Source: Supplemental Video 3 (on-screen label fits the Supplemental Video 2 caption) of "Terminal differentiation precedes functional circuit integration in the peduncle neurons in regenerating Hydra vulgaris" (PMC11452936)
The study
The authors made transgenic Hydra vulgaris with nuclear tdTomato in ec5 peduncle neurons and the calcium sensor GCaMP7s in all neurons, and imaged neuron identity and activity in uninjured and regenerating animals.

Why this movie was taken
It belongs to the uninjured reference recording. A behaving animal between coverslips 100 µm apart was imaged in 3D by SCAPE light-sheet microscopy (1.3 volumes per second), and its neurons were tracked by software. Each coloured dot is one tracked neuron; colours appear to tell cells apart, not report a marker. The meaning of the thin lines and of dot brightness is not stated. Three views: XZ top left, YZ top right, XY bottom left. Scale bar 200 µm; playback 1X; no clock.

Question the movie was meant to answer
How do individual neurons of the foot change position in three dimensions during the recording, and can each be followed?

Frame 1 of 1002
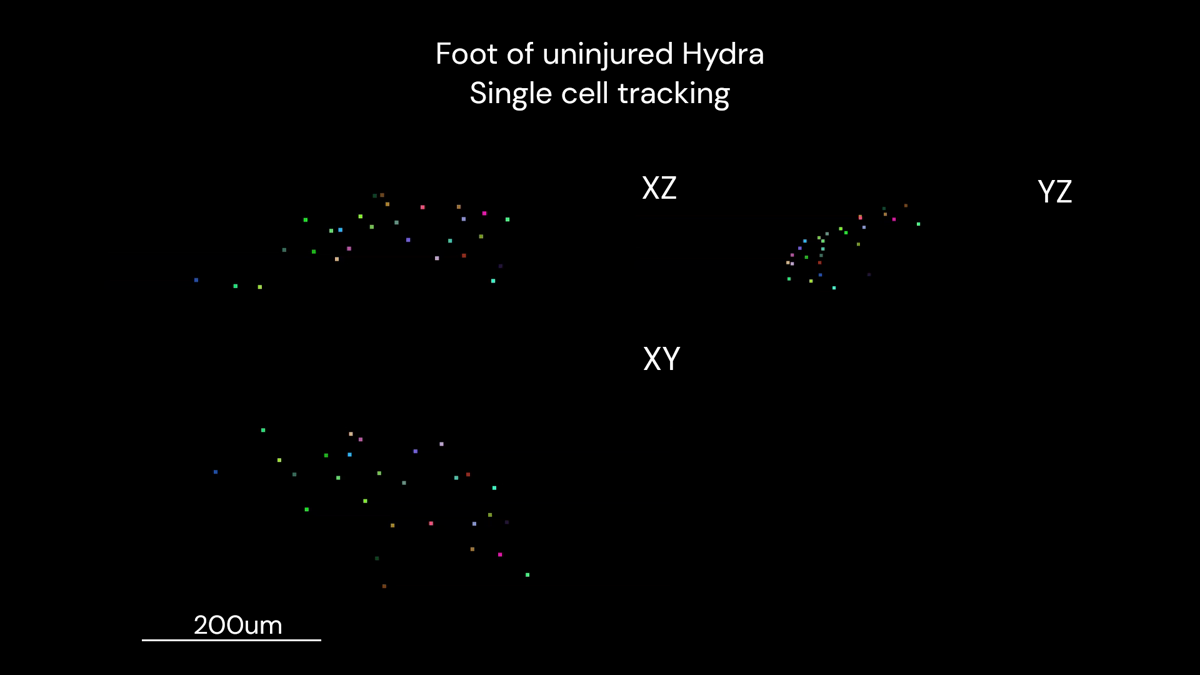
The Hydra foot is a muscular tube whose neurons lie scattered as a net among the cells that move it. Known from other work, ectodermal epitheliomuscular cells carry longitudinal fibres that shorten the body, while endodermal ones carry circular fibres that narrow it, with the elastic mesoglea between (PMC10942621). Peduncle ec5 neurons fire together, and their firing is followed by longitudinal contraction (PMC8144215). Neuron bodies should hardly migrate over a recording like this, so displacement would mostly report the tissue carrying them: contraction, elongation, bending or drift. The experiment asks whether each cell can be followed through that deformation, which is needed before any calcium trace can be assigned to one neuron.

Here about 28 tracked neurons are spread, mostly tens of micrometres apart, over roughly 350 by 175 µm, as expected for a diffuse net rather than a ganglion. In XZ, probably close to an end-on view, they form an arch, and from the side (YZ) many fall along a slanted line, which suggests part of a curved wall that slopes down toward the closed basal end. Their depth range, about 100 µm, fits the gap; the views are drawn in perspective, so deeper cells look slightly closer together than they are.

The dots are probably ec5 cells, because in the paper's fluorescence movie of the same recording they lie on tdTomato nuclei. That movie also shows GCaMP7s already high in most of these cells and falling, so the recording probably opens during or just after contraction-related firing. The tracks alone cannot show this, and the arrangement serves as the reference for later movement.

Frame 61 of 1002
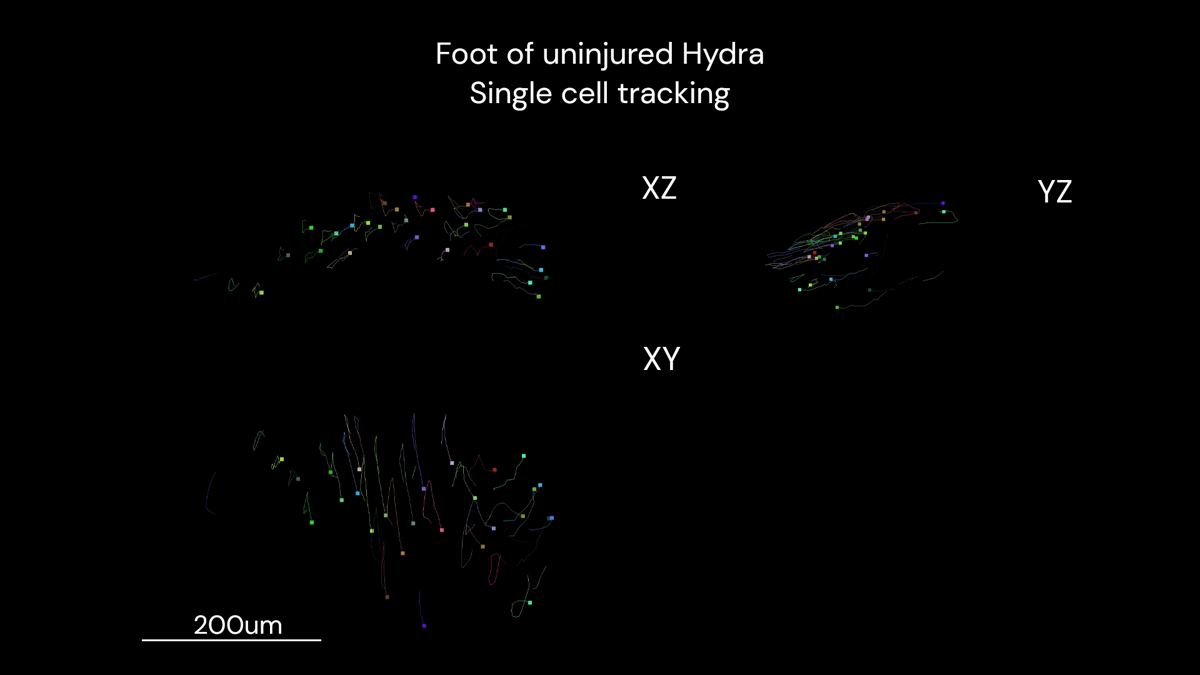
The foot wall moves and deforms here, carrying its neurons with it. In XY, central neighbours first travel roughly 40 µm together toward the rounded end of the foot (forward, in these notes), then reverse around frame 21 and go back past their starting positions, the longest return being about 90 µm. Keeping their order fits cells embedded in one sheet rather than migrating singly. Their paths (the thin lines record past positions) run largely along the slanted wall in YZ, so the wall probably slides or rolls along its own curved surface.

Rigid drift cannot be the whole story: several neurons on one flank, where cells are sparse, barely shift, while those on the other, denser flank spread outward by some 30–40 µm. The rearward return is probably a weak contraction: in the fluorescence movie of the same recording, GCaMP7s in these neurons falls as the wall moves forward, rises again from about frame 25 to a peak near frame 45 as the wall is drawn back, and is fading by frame 61. The tracks themselves show no activity, and bending could contribute.

Most central neurons stay followed through the reversal, but some tracks end, including the outermost, and others begin, probably as cells leave or enter the imaged volume or detection fails.

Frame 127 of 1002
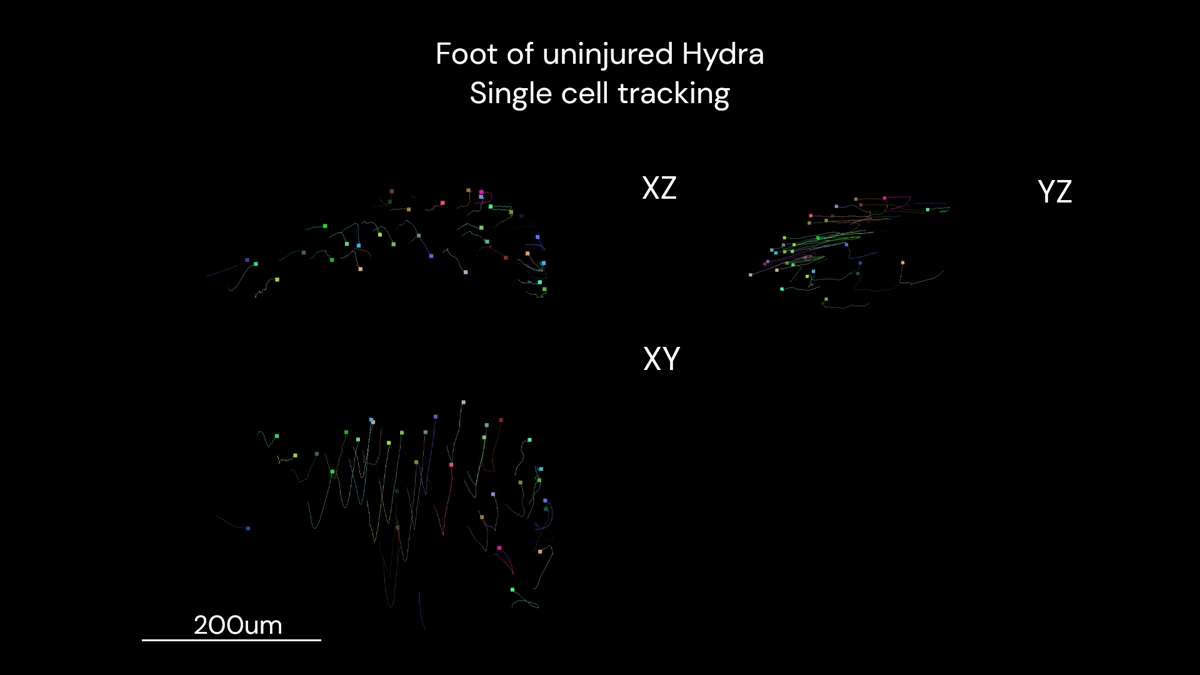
The foot wall pauses, then swings back forward, so its neurons are following a back-and-forth body movement. Central neurons creep only about 5–12 µm to frame 83, then reverse together, travel fastest around frames 94–116 and slow by 127, most covering about 65–110 µm in XY while neighbours mostly keep their order. Central cells also shift some 15–20 µm in depth, supporting a curved wall sliding or rolling.

This is not a perfect rewind: several central neurons regain roughly their frame-21 level but lie about 25–30 µm to one side. Neurons on the sparse flank move inward, while the outermost dense-flank cells move less than 20 µm, although many inside them move 35–70 µm, so the sheet shears and is compressed slightly across its width. Longitudinal muscle relaxing and strain released from the mesoglea probably drive the swing: in the fluorescence movie of the same recording, GCaMP7s in these neurons falls close to baseline around frames 79–91, just as the swing begins.

Most central tracks survive this second reversal, and two that nearly overlap in XY appear well separated in depth, showing why 3D tracking matters.

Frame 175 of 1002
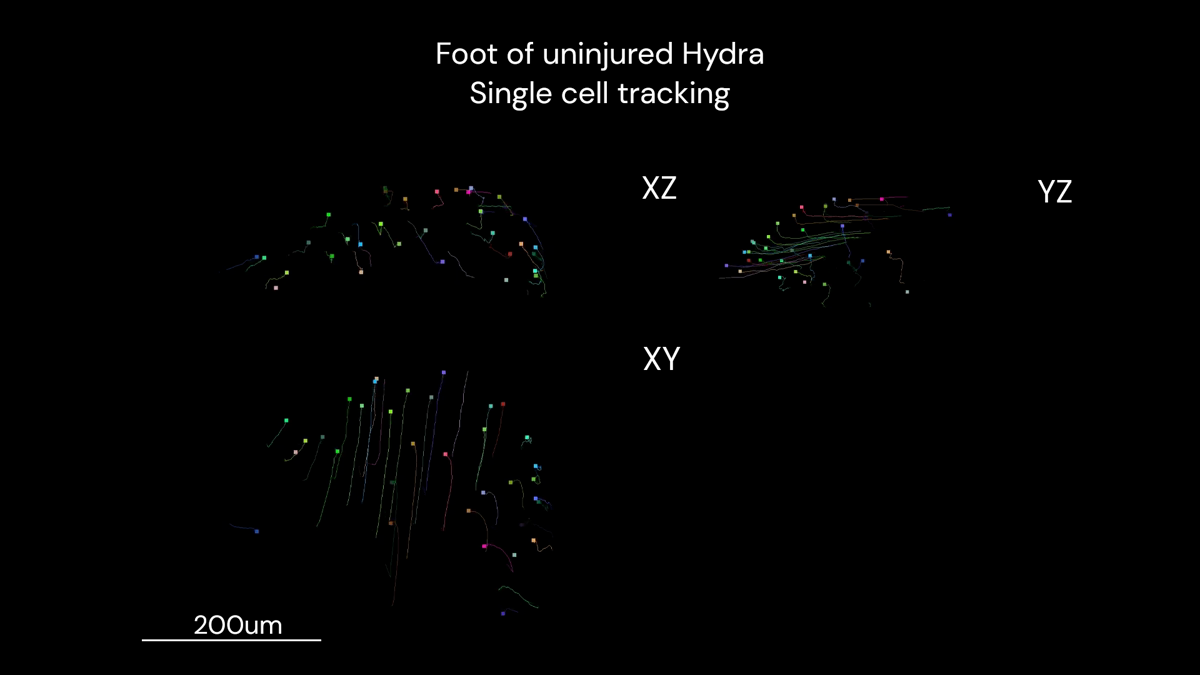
The foot wall keeps moving the same way but more slowly, and it now appears to stretch. Leading central neurons advance steadily by another 35–50 µm in XY, with no third reversal, so the slowing at frame 127 was not the end of the swing. Neurons behind them move only 5–20 µm, widening the gap along the direction of travel, while cells on both flanks move about 10–17 µm inward.

Lengthening one way and narrowing the other suggests elongation. Endodermal circular muscle squeezing the tube while longitudinal muscle relaxes could produce this, though passive mesoglea recoil might contribute; GCaMP7s in these neurons is near baseline in the fluorescence movie of the same recording, so contraction firing is not involved. The leading and lagging cells lie at different depths on the slanted wall, however, so a bend or roll could also separate them.

Most central neurons keep both order and identity, including the pair overlapping in XY but about 30 µm apart in depth. The frontmost track ends after frame 135, and a few peripheral tracks end or begin, so following is weakest at the margins.

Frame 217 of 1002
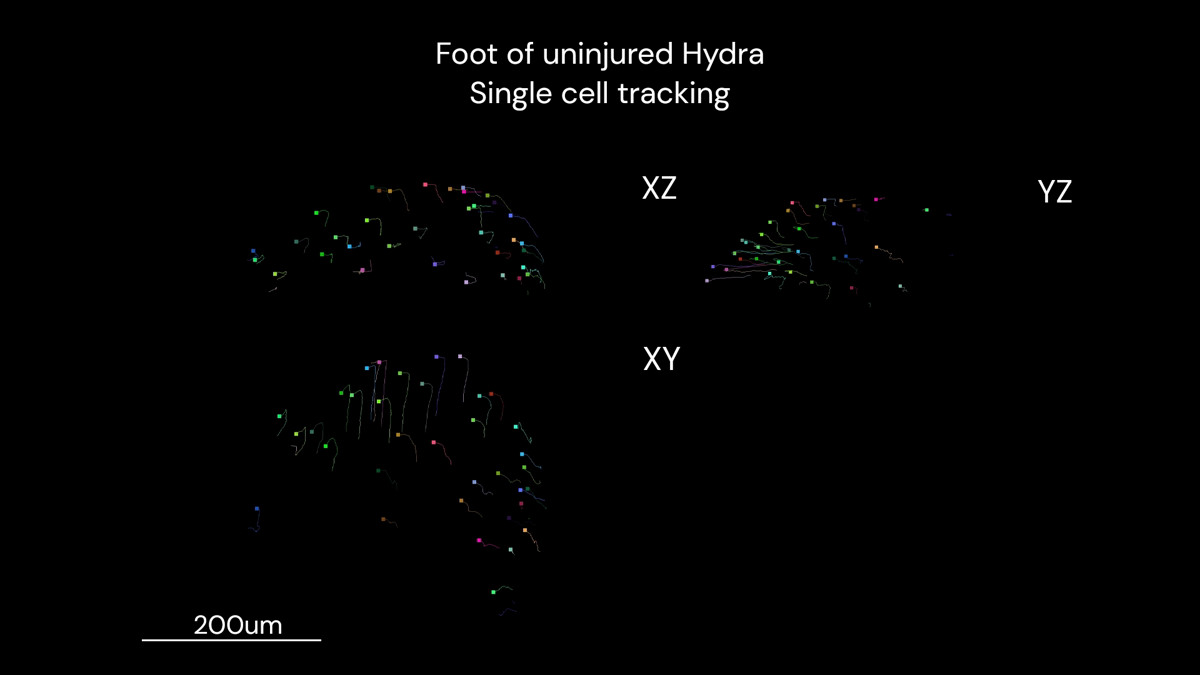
The foot wall finishes its long swing and then shifts sideways almost as a unit. Central neurons advance another 10–18 µm in XY, slow almost to a halt by frames 203–210, and are then carried about 5–11 µm across their former path by frame 217. Little depth change accompanies the shift, so it looks like sway in the coverslip plane, unlike the earlier slide along the curved wall. One flank also backs up 5–8 µm while the opposite flank does not, adding slight rotation.

Neurons on both flanks shift the same way, which argues against circular squeezing here. One-sided longitudinal contraction or a pull from the body beyond the view could cause it; GCaMP7s in these neurons stays at baseline in the fluorescence movie, so a pull or passive slip is likelier.

A front neuron missing at 175 is redetected by 182 at the tip of its path. One neuron of the XY-overlapping pair is lost between 203 and 210, and another track begins about 10 µm to its side. This is probably a second, neighbouring neuron rather than a new identity for the same cell, because the new track keeps a different offset from the pair's other member. Closely packed front cells are thus detected only in turn.

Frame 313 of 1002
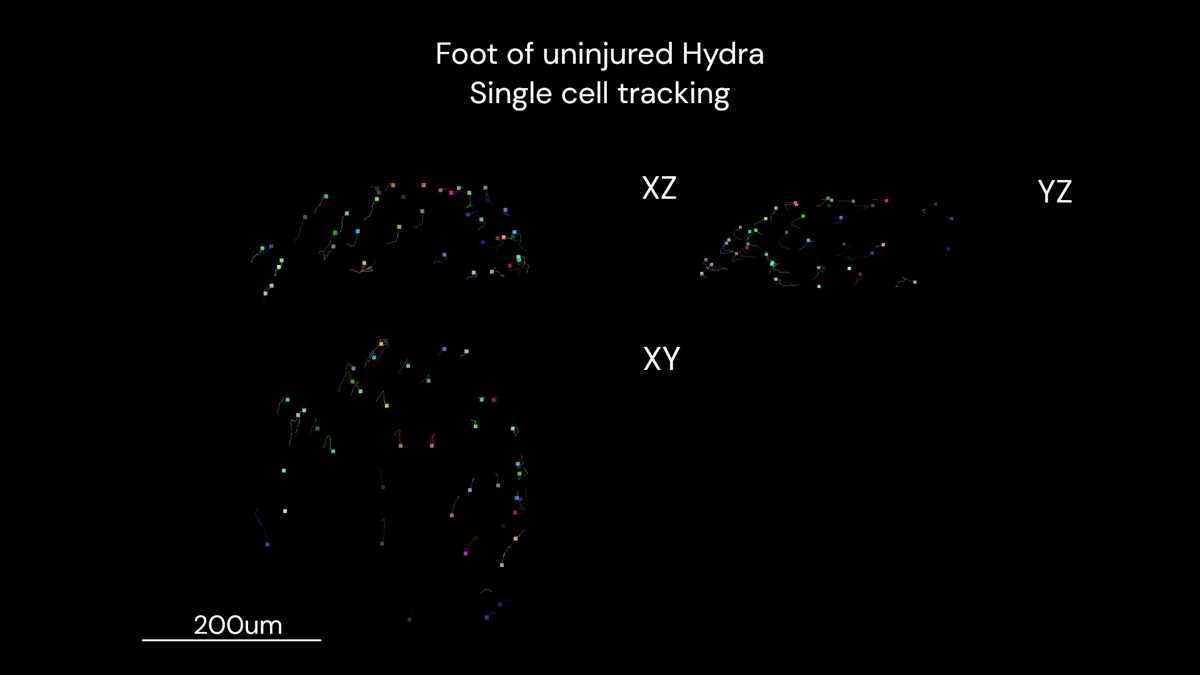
The foot now appears to lengthen and narrow, after a short forward creep. Until about frame 265 most central neurons edge a further 5–20 µm forward; from about 281 the front cells nearly hold while those behind retreat 7–20 µm, so that mid-crown cells end close to their frame-217 level and only the rearmost end about 30–40 µm behind it. A front and a rear neuron thus separate from about 180 to 220 µm in XY. Centre and sparse flank shift back by some 10 µm, undoing the sideways sway, while much of the other flank moves 5–15 µm the opposite way, so the two sides converge.

This supports elongation better than frame 175 did: probably longitudinal muscle relaxing, with circular squeezing or mesoglea recoil. GCaMP7s in these neurons stays at baseline in the fluorescence movie, as expected without contraction firing. Many mid-depth neurons also rise 15–28 µm along the curved wall, however, so bending or rolling contributes. The front edge of the imaged volume cuts across the frontmost cells there, so their apparent hold, and the exact length, are less certain.

Most central cells stay followed, but the two close neighbours at the front are detected in turn or together (both by 223). By 265 one track sits about 10 µm to the side, where the other had been, probably an identity swap. New tracks also start along the sparse flank.

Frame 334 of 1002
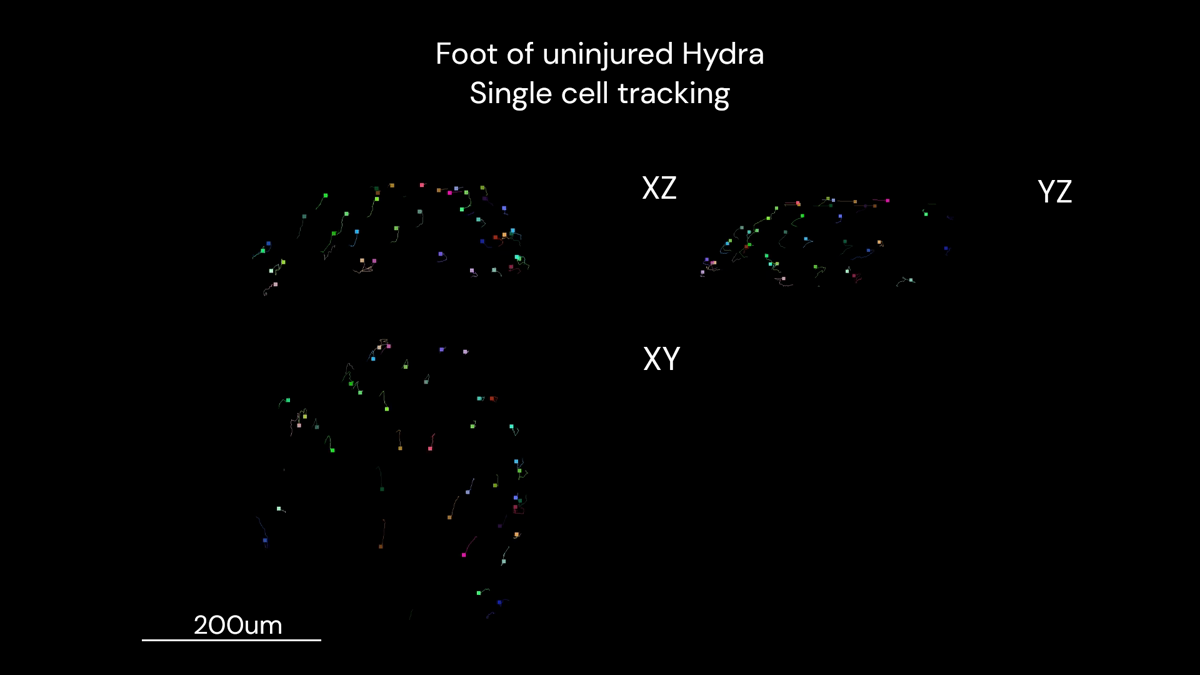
The foot nearly stops moving and holds its lengthened shape, so the elongation seen by frame 313 was not followed by immediate recoil. Most central neurons slip back only 2–4 µm, and a front and a rear cell remain about 220 µm apart in XY. Several deeper neurons along both edges edge 2–5 µm forward instead, perhaps a trace of rolling, but this is close to tracking noise. Little muscle action or balanced opposing tone would both fit this pause; GCaMP7s in these neurons is at baseline in the fluorescence movie, which favours the absence of contraction drive.

Between frames 327 and 331, two neighbouring neurons on the sparse flank step back about 9–14 µm, while cells 15–30 µm away hardly move and another farther back shifts outward. Local puckering of the wall is possible, but reassigned positions seem likelier, since three other tracks are lost in the same interval.

A neuron track begins beside the front cell by 317, and a rear neuron reappears along its old path by 323. Even in nearly still tissue, tracks break, so deformation is not the only limit on following cells.

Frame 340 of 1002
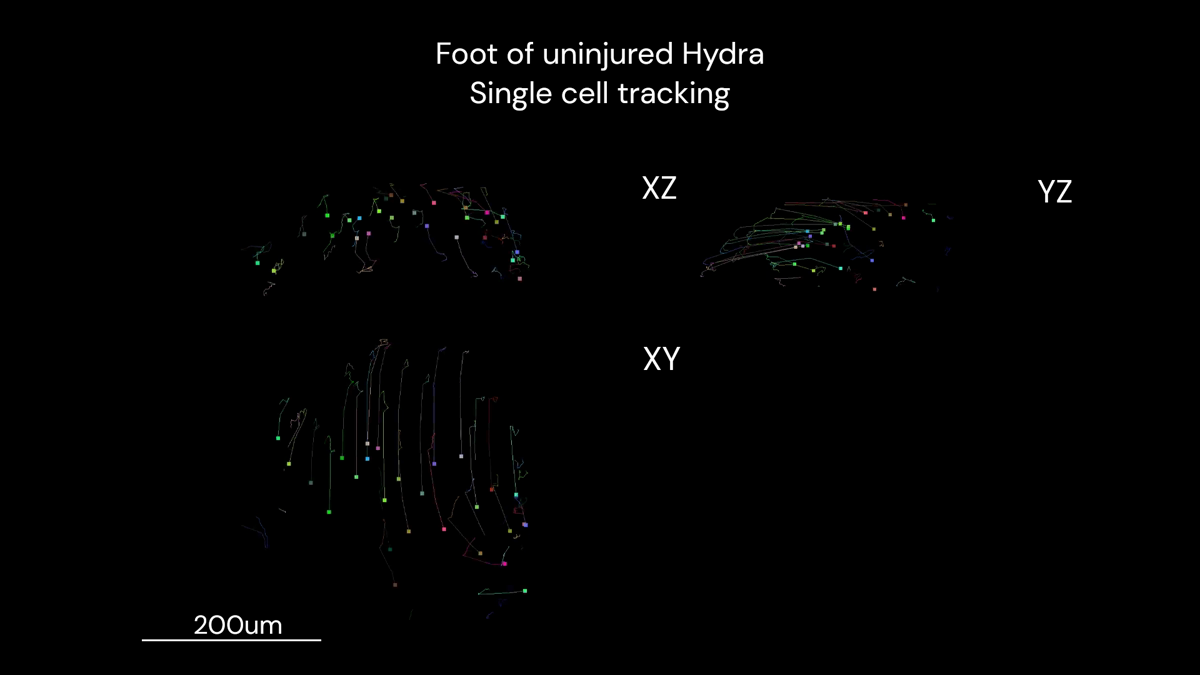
The foot contracts abruptly, giving the clearest sign so far of longitudinal muscle shortening. After almost no movement to frame 335, the central neurons sweep rearward together within two imaged volumes, the front cells covering about 105–130 µm in XY, whereas the rearmost cell followed moves only about 40 µm. A front and a rear neuron close from roughly 225 to 155 µm apart, and both flanks spread outward, rear cells on one side by 45–50 µm. Shortening with widening fits a fluid-filled tube pulled in lengthwise, more than a bend or drift.

In the first of these volumes (between frames 335 and 337) mid-foot neurons move about 45–55 µm but front cells only about 30 µm; in the next, front cells move about 80 µm and catch up. The pull may start behind the front, although each volume takes about 0.8 s to scan and its parts are not sampled at one instant. Front cells also rise by about 25–30 µm along the curved wall.

This is almost certainly the start of a contraction burst. The tracks show no firing, but in the fluorescence movie of the same recording GCaMP7s jumps about sevenfold over its resting level in almost all these ec5 neurons in the same volume as the first movement. In other work ec5 firing is synchronous and contraction follows it within about 0.4 s (PMC8144215), too short a lag to see at this rate. Central neurons mostly stay followed through this fast movement, but many tracks end at the margins.

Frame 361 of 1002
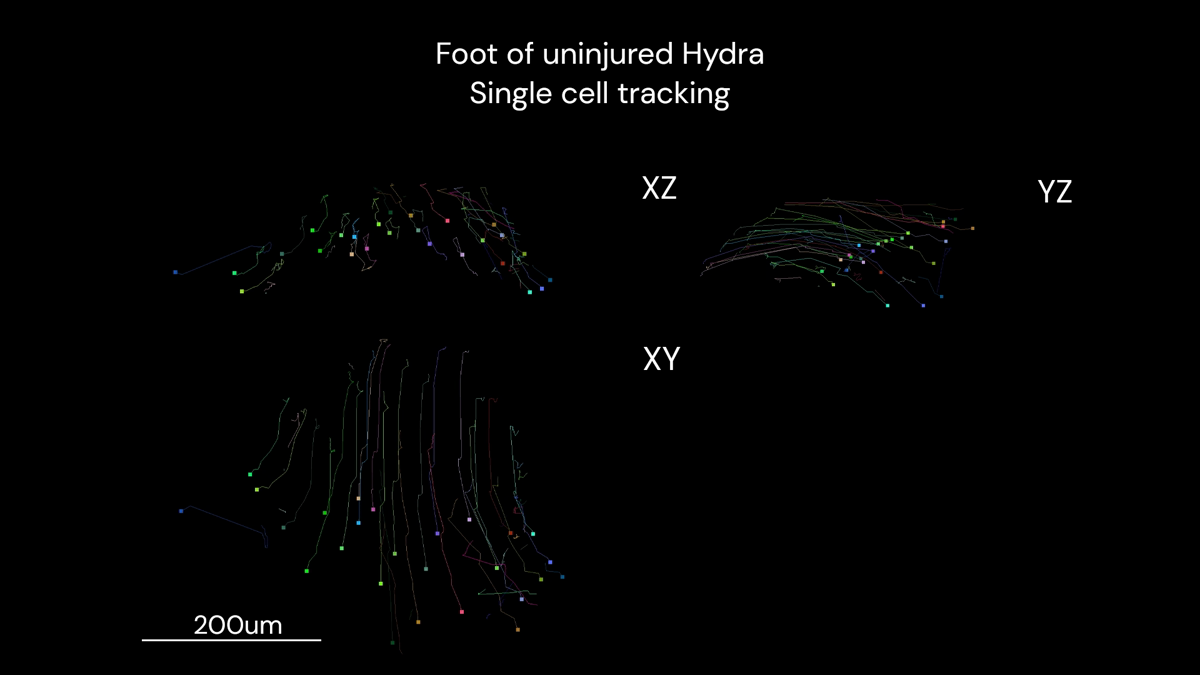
The foot wall is pulled farther rearward after only a brief pause, so the contraction continues in steps. Central neurons barely move until about frame 347, surge together by 354, slow, then surge again by 361. Successive pulses of a contraction burst ratchet the tissue: in the fluorescence movie of the same recording, GCaMP7s in these neurons dips to 347 and rises again at 349, just as the wall begins to move again. A smaller rise near 359 accompanies the last surge, but is too small to be sure of.

The strain has changed, however. Front neurons now advance about 55–80 µm in XY but rear ones about 80–100 µm, so a front and a rear neuron separate from roughly 100 to 140 µm. The imaged patch is therefore no longer shortening; pull from muscle farther along the body probably drags and stretches it, or the curved wall rolls into view. Flank neurons spread outward and many also move deeper, some by about 30 µm, which fits a widening or rolling tube better than flat drift.

Most central neurons keep their order and their tracks through these surges, including the close front pair. A neuron far out on the sparse flank lies 70–95 µm from its earlier path, probably a mistaken link.

